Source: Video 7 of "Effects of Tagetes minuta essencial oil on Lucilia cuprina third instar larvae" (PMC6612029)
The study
The authors place groups of 20 third-instar larvae (L3) of the Australian blowfly Lucilia cuprina in glass vials on filter paper (12.56 cm2) impregnated with 0.2 mL of Tagetes minuta (marigold) essential oil dissolved in acetone, and examine them at set times to assess the oil as a candidate biopesticide. Controls receive acetone only.

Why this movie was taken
It puts four recordings side by side for comparison. Layout is 2 x 2: a (top left), control, acetone only, 24 h of exposure; b (top right), 1.59 µL/cm2 (10%) oil, 6 h; c (bottom left), same oil dose, 24 h; d (bottom right), same oil dose, 48 h. The letters are not visible in the first frame. Filmed through a stereomicroscope in ordinary colour, with no stain or fluorescent marker; each round field is the eyepiece view. The hours are exposure times, not the length of the clip. Frame interval and scale are not stated.

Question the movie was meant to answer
How do the movement, body colour and body surface of the larvae compare between the control and the oil-treated groups at the different exposure times?

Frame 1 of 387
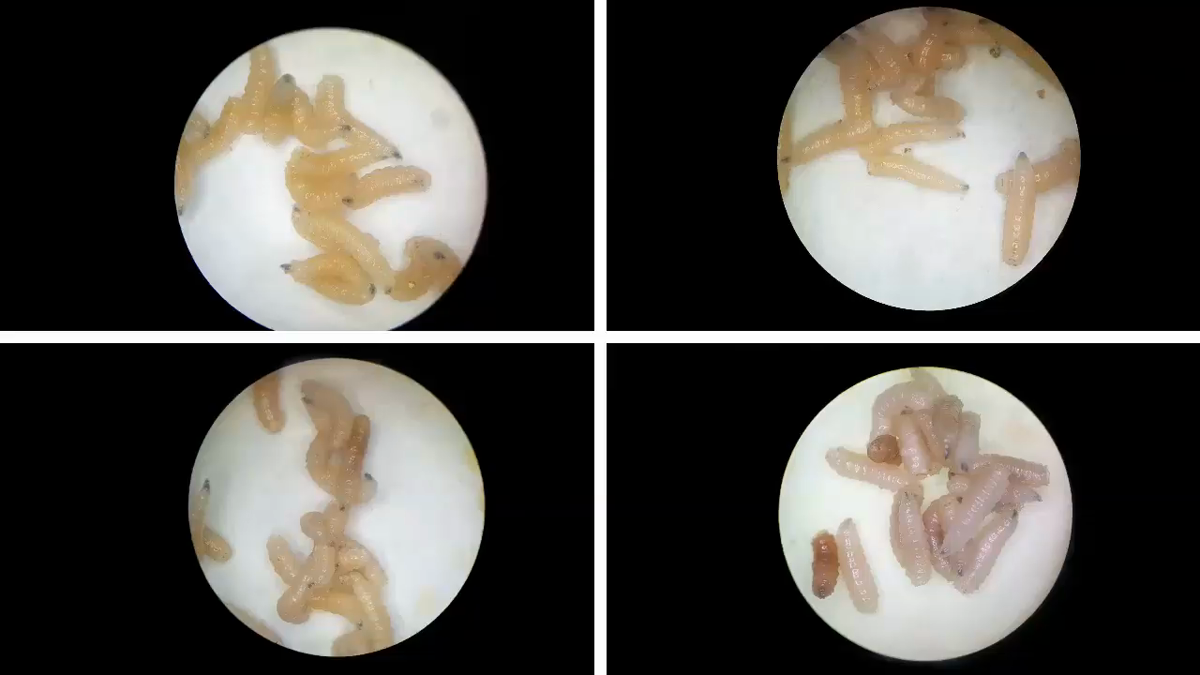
The system is the third-instar blowfly larva, a legless maggot whose soft cuticle encloses pressurised body fluid. Body-wall muscles contract against this fluid in head-directed waves, while mouth hooks at the tapered head anchor each step; the blunt tail carries the paired spiracles, which admit air to the tracheae. The cuticle is fairly transparent, so much of the larva's pale colour comes from the fat body beneath. At pupariation, steroid hormone signals make the larva shorten and widen into a barrel (as shown in Drosophila, PMC5226733) and its cuticle harden and tan.

The experiment asks whether Tagetes oil disturbs these functions. Its lipophilic terpenes probably enter through cuticle and spiracles; in other insects essential oils act on nerve targets and cause paralysis, then death (PMC5943938).

The control larvae are plump and straw-coloured, some bent or strongly shortened and others extended, as expected of working muscle. Larvae exposed for 6 h still resemble them. At 24 h one treated larva is clearly darker, and at 48 h most bodies have lost the straw tint and look greyish pink, with two brown ones among them. The brown one lying side-on is about 70% as long as its neighbour but only slightly wider, and keeps a grooved, notched outline. It could be an abnormal early puparium or a dying larva that contracted and melanised. Lighting differs between recordings, so subtle colour differences are uncertain, and one frame cannot show who is moving.

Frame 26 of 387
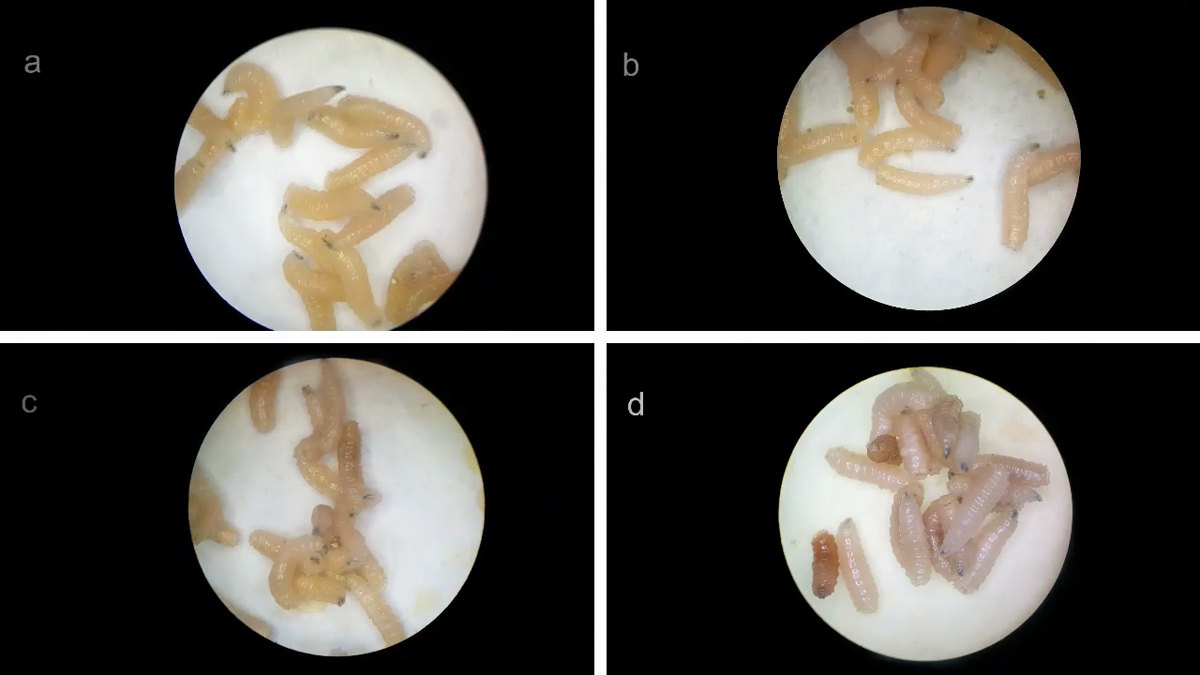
The nerve and muscle system still drives movement in the control and at 6 and 24 h of oil exposure, but shows no sign of doing so at 48 h. Control larvae lengthen, shorten and swing their tapered front ends, and several crawl to new positions. This probably needs motor circuits in the nerve cord to fire segment by segment, with one-sided contraction bending the body against its fluid.

At 6 h larvae also curl and one folds its front end sideways, though they travel less. At 24 h one larva stretches away from its neighbours and the lower cluster rearranges, so the oil has not abolished neuromuscular function in the whole group. The darker larva there shifts only slightly, perhaps pushed by others.

At 48 h every body holds its pose, which suggests death or deep paralysis, although the interval is short. Stillness cannot settle what the two brown bodies are, because puparia are immobile too.

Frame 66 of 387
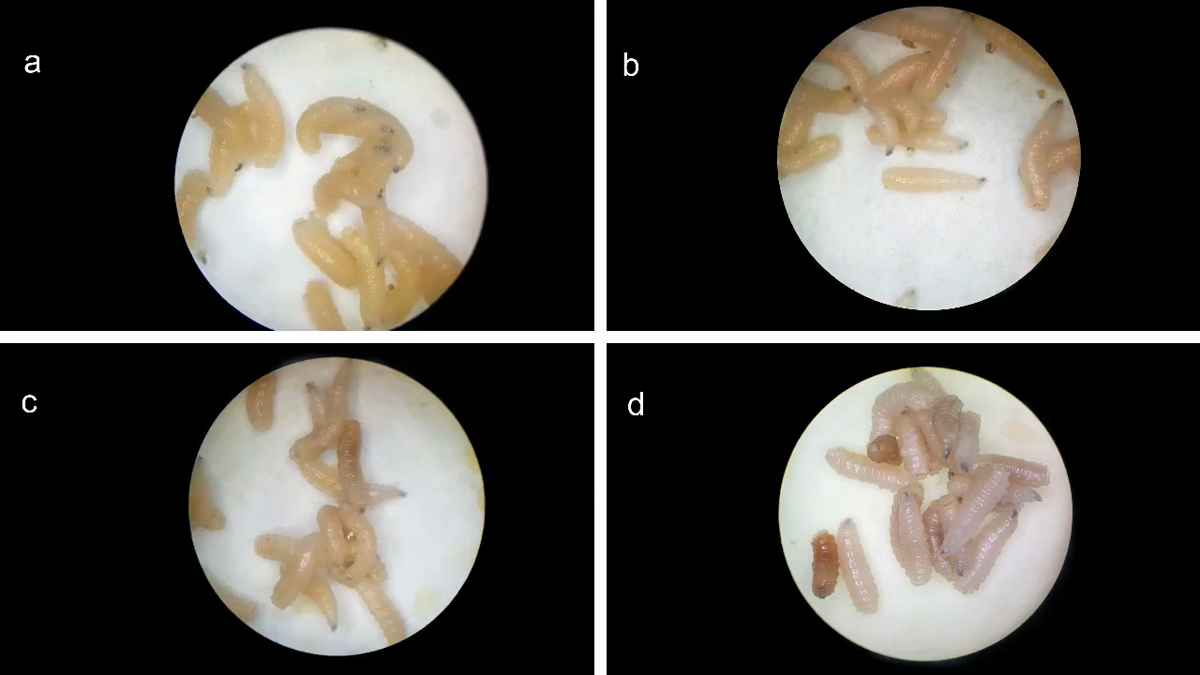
The larvae's motor circuits keep producing varied movement in the controls and, at 6 and 24 h of oil, still produce bending and extension. Control larvae break up and re-form their cluster as some crawl apart and others arch over neighbours, reversing their curvature. Such flexible switching suggests that forward waves and left-right turning are both intact, probably with touch from neighbours prompting some turns.

At 6 h the crowded larvae change places, the pair at the edge folds up, and a new tapered tip enters the field, though the bodies still shift less than in the control. At 24 h one larva in the upper group shortens and bends, then stretches out again, and lower larvae coil round each other. A pale larva lying beneath the darker one also reaches its transparent, dark-tipped front end out past it. These muscles can therefore still contract and relax, but movement is uneven: the darker larva stays almost in place. It remains slender with a narrow, dark-tipped front end, so it shows no sign of the shortening of pupariation, and failing function or simple rest fits better.

At 48 h no pose changes, strengthening the case for death or deep paralysis.

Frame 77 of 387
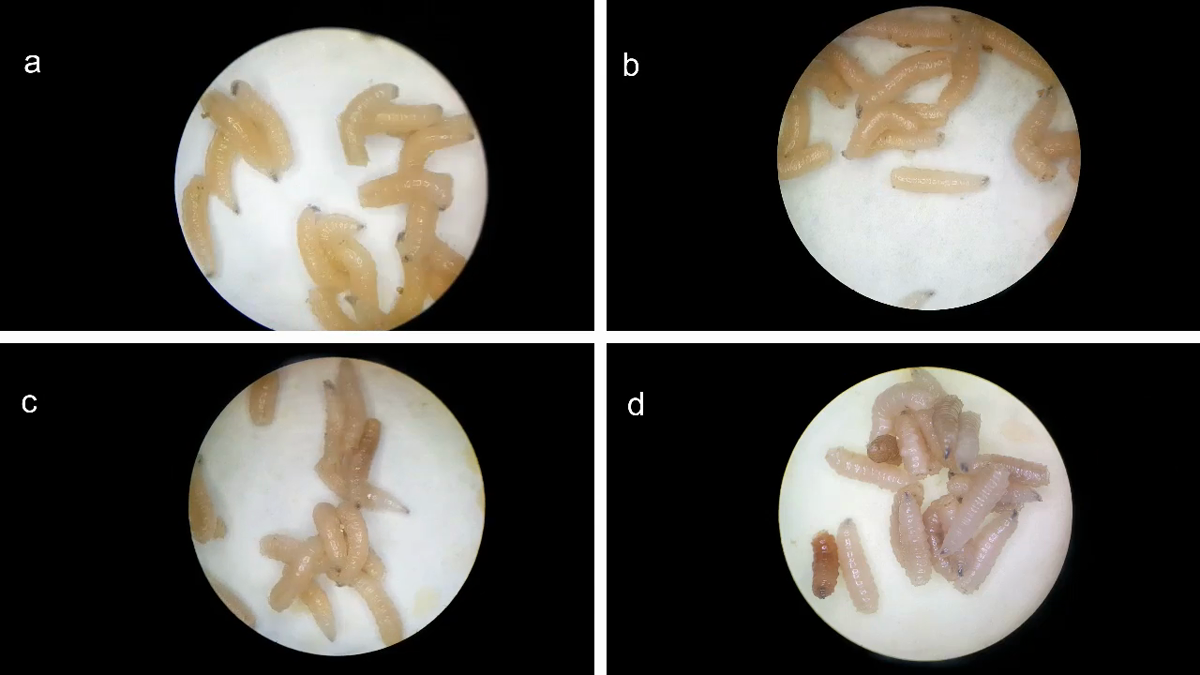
The larvae's motor system now shows local control of the front segments, separate from travel. In one control larva of the arched group, the tapered front end reaches out past its neighbour, then curls back on itself while the rear stays put; below it, another lifts and swings its tip. Such probing probably comes from one-sided contraction of the front segments, bringing the head's sense organs over new ground. The final control rearrangement is abrupt, nearly three times the usual frame-to-frame change across the whole group, so it may be an edit or skipped frames and says nothing reliable about speed.

At 6 h, clustered larvae unfold and bend around one another, while the solitary larva stays straight and barely advances, so activity differs between individuals. At 24 h, a bent upper larva straightens and the darker one tilts beside it without clearly changing length, while the pale larva beneath swings its extended front end downward. This fits passive displacement of the darker larva better than its own crawling, though weak contraction remains possible. At 48 h nothing moves, which again fits death or deep paralysis.

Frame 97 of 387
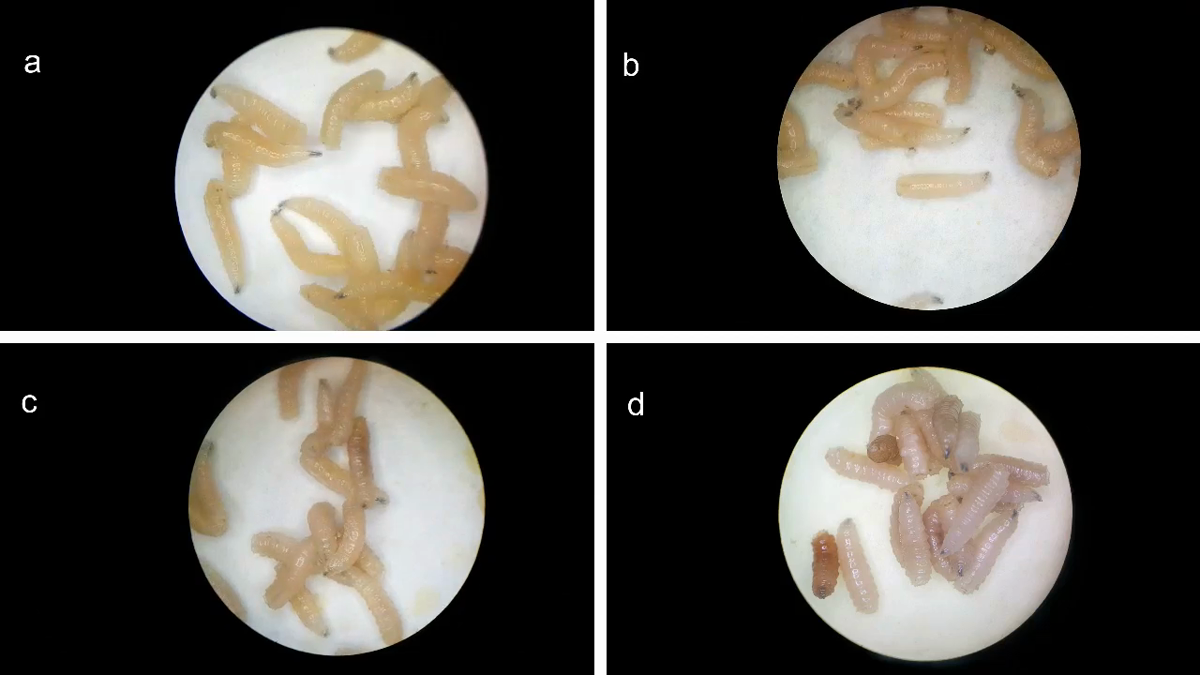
The control larvae are working as hydrostatic skeletons, with body-wall muscles redistributing a nearly constant volume of fluid. The one lying across its neighbour drives its front segments into a long, narrow cone and later appears short and blunt again. Probably transverse and oblique muscles narrow the segments to extend them, and longitudinal muscles pull them back. The folded pair below straightens and reaches into open space. The last control rearrangement is again abrupt, possibly a cut, so I would not time that retraction.

At 6 h, the solitary larva flexes slightly and straightens with almost no travel, so its muscles work even though it does not crawl away, while clustered larvae keep shifting.

At 24 h, a larva withdraws its extended front end and an upper one bends sharply. The darker larva swings upright as they move, without clear lengthening, again consistent with being pushed.

At 48 h no body moves, so the contrast with 24 h persists.

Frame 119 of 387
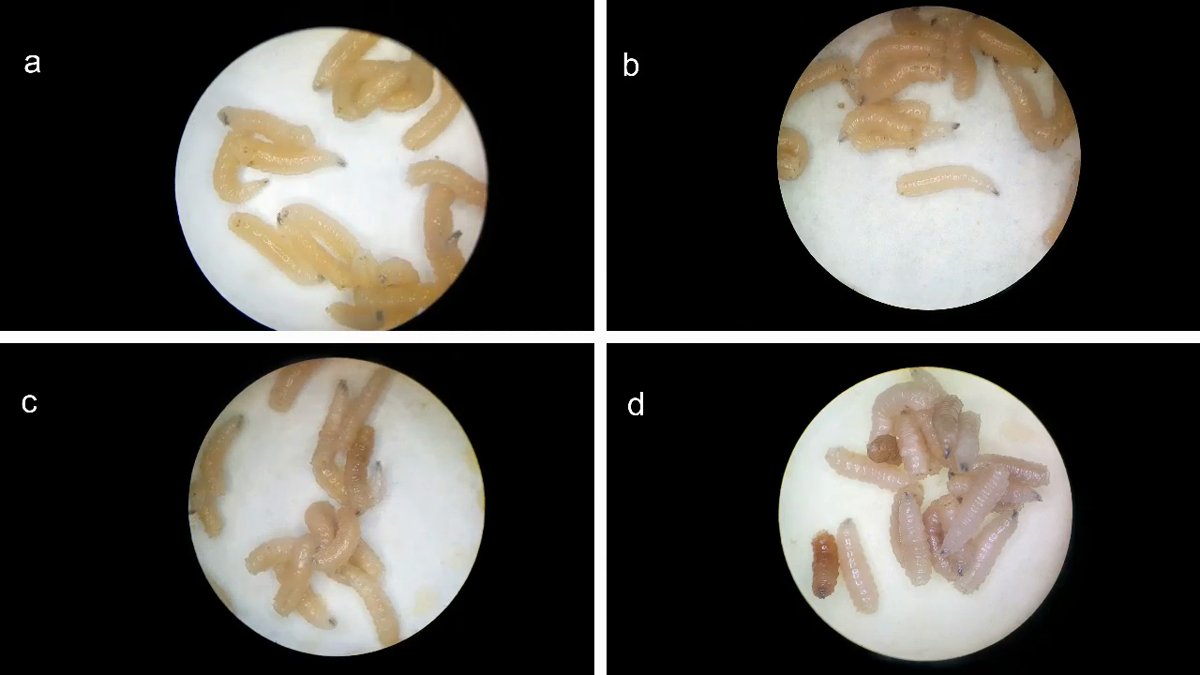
The control larvae's motor circuits now combine whole-body travel with local bending. The larva beside the folded pair turns and crawls tapered end first along its neighbour toward the lower cluster, probably by repeated contraction waves with the mouth hooks gripping ahead. Meanwhile the arched larvae coil into a compact knot, and another extends its front end, hooks it sideways and shortens again. Contact with neighbours may guide this regrouping.

At 6 h, larvae at the edges enter, leave and curl up, while the solitary one bends its front end but still barely advances.

At 24 h, the sharply bent upper larva straightens, and a narrow, pale front end beside the darker larva reaches outward, then curls up. It lies in line with the pale larva that passes beneath the darker one, so it is probably that larva's head; the darker larva's own dark tip points down just below. The darker larva itself only tilts, which still fits being moved by its neighbours.

At 48 h no pose changes, still fitting death or deep paralysis.

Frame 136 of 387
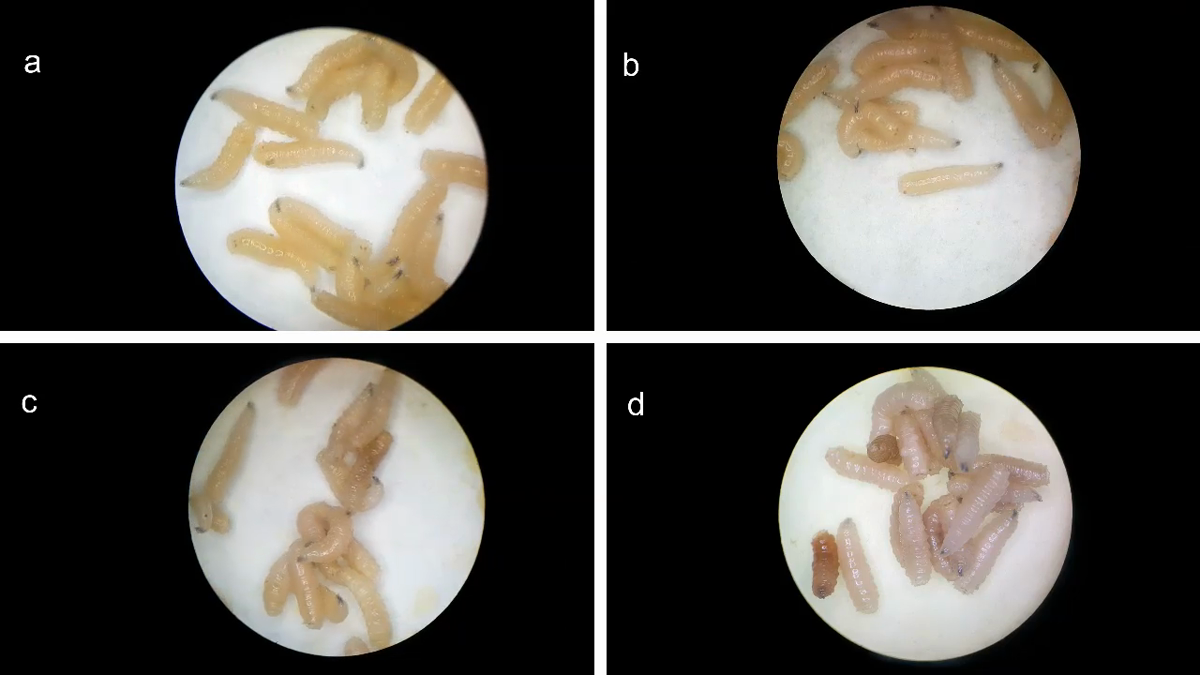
The control larvae are releasing one posture and switching to another, which probably requires motor circuits to relax muscles on one side of the body while recruiting the other. The knot at the left opens: the hooked larva straightens, then narrows its front end and reaches outward, away from its neighbours. The larva it had clasped lengthens, then shortens and bends. Below, two neighbours extend their tapered front ends side by side, then pull back. Several dark-tipped heads gather in the lower cluster; blowfly maggots are known to aggregate, though feeding cannot be inferred here.

At 6 h, the solitary larva reverses its curvature without crawling away, so muscles on both sides of its body work. The folded larva at the edge opens.

At 24 h, the larva at the edge stretches out, but the upper group bunches. The darker larva tilts among moving bodies, and overlap still hides whether it drives this.

At 48 h no body moves.

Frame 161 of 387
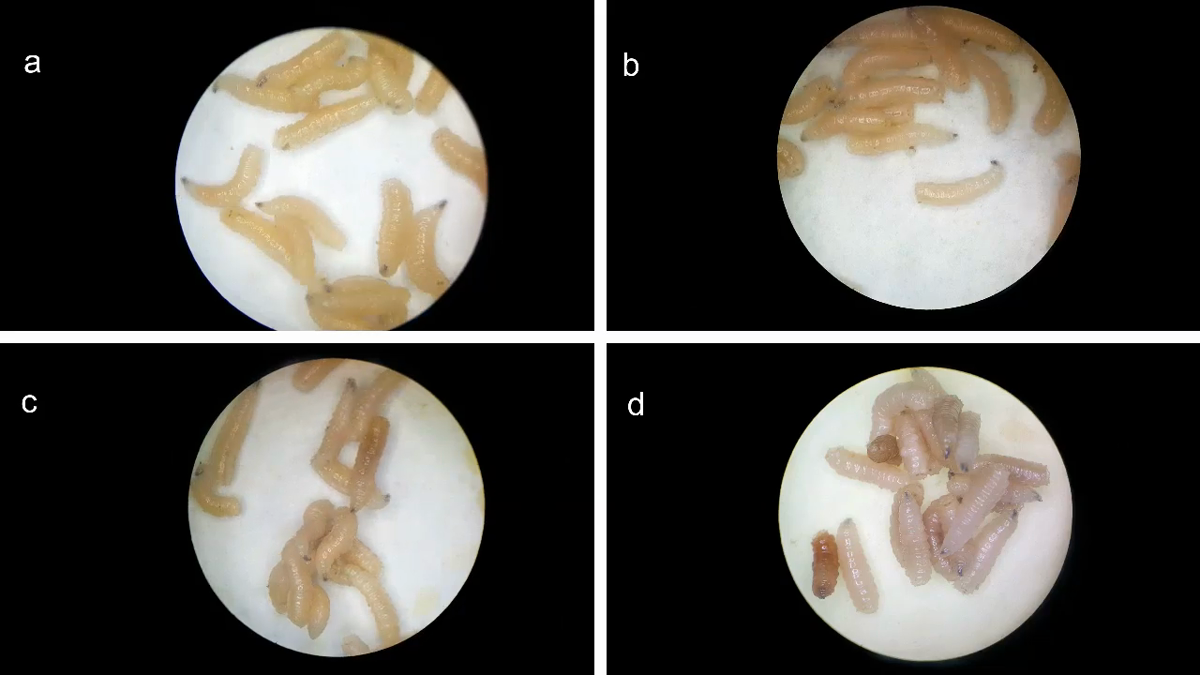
The control larvae are loosening their lower aggregation while the motor circuits of individual animals switch between folding and extension. Two larvae draw clear of the cluster, leaving a gap beside them, and a neighbour folds back on itself, then reopens. The larva at the edge bends sharply in mid-body while its dark-tipped end stays near one place, probably through one-sided contraction of a few segments. Above, the arch has become a loose, side-by-side group, so contacts are continually made and broken.

At 6 h, the knotted larvae straighten and lie alongside one another; the solitary larva shortens and curves with little travel.

At 24 h, the looped larva in the lower group begins to uncoil, so its longitudinal muscles can still relax. The darker larva swings upright and more of it comes into view, but its whole length, from blunt rear to dark tip, hardly changes. It still lies across the pale larva, whose curled front end emerges at its base. The swing can therefore be passive, turned by the moving body beneath, though its own contraction is not excluded.

At 48 h no body moves.

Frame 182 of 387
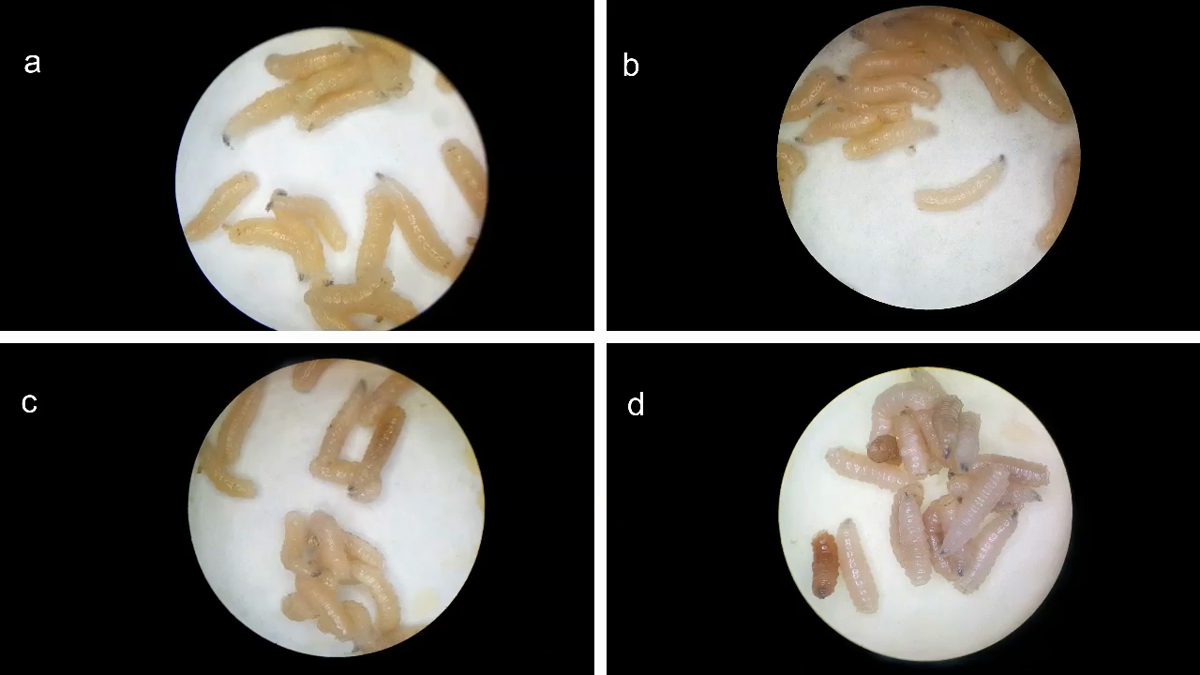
The control larvae are drawing toward the lower aggregation I described as loosening, head first. One larva narrows its front end into a cone, pushes its dark tip in among the bodies and keeps it there. Its rear only swings sideways and does not yet follow, so this is reaching and contact, not a completed crawl. Extension by body fluid and mouth-hook grip probably hold the tip in place, and contact or chemical cues from neighbours may guide it. Its neighbour, whose head had curved out toward open ground, swings that head across to the first larva's rear and stretches alongside. In the upper group, one larva first draws back and then reaches far out, sweeping its head into open ground.

At 6 h, a clustered larva retracts its extended front end and others shift at the edge, while the solitary larva only straightens slightly.

At 24 h, the lower larvae coil into a looser ring. The pale larva beneath the darker one swings its dark-tipped head right across the darker larva's base to the other side, so its muscles bend it both ways. The darker larva stays upright above and does not visibly drive the swing.

At 48 h no body moves.

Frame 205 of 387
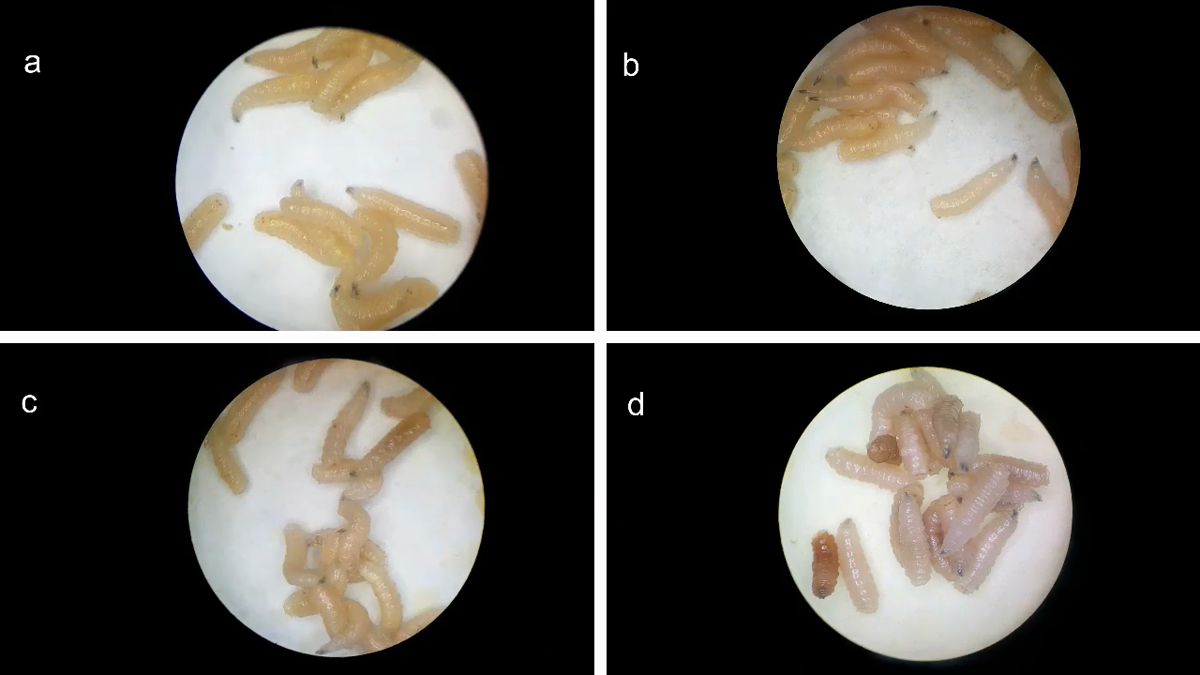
The control larvae are drawing their lower aggregation together again, with neighbours bending inward until several dark-tipped heads meet at one spot. Touch and chemical cues probably favour this head-to-head packing. Within the cluster, two front ends narrow and rise side by side into open space, then shorten back, a brief probing movement. The upper larva that had reached out first pulls in, then stretches longer than before and curves its head downward, so its muscles alternate cleanly between shortening and extension.

At 6 h, the solitary larva straightens and gains a little ground head first, and another larva pushes its tapered head in at the edge.

At 24 h, a lower larva extends across the gap to the upper group and then bends. As it arrives, the darker larva tilts away from its neighbour, pivoting about its own dark-tipped front end, which rests on the back of the pale larva below. Mouth-hook grip could hold that end in place. A push or a touch response would both explain the tilt, so it does not settle whether the larva drives itself.

At 48 h no body moves.

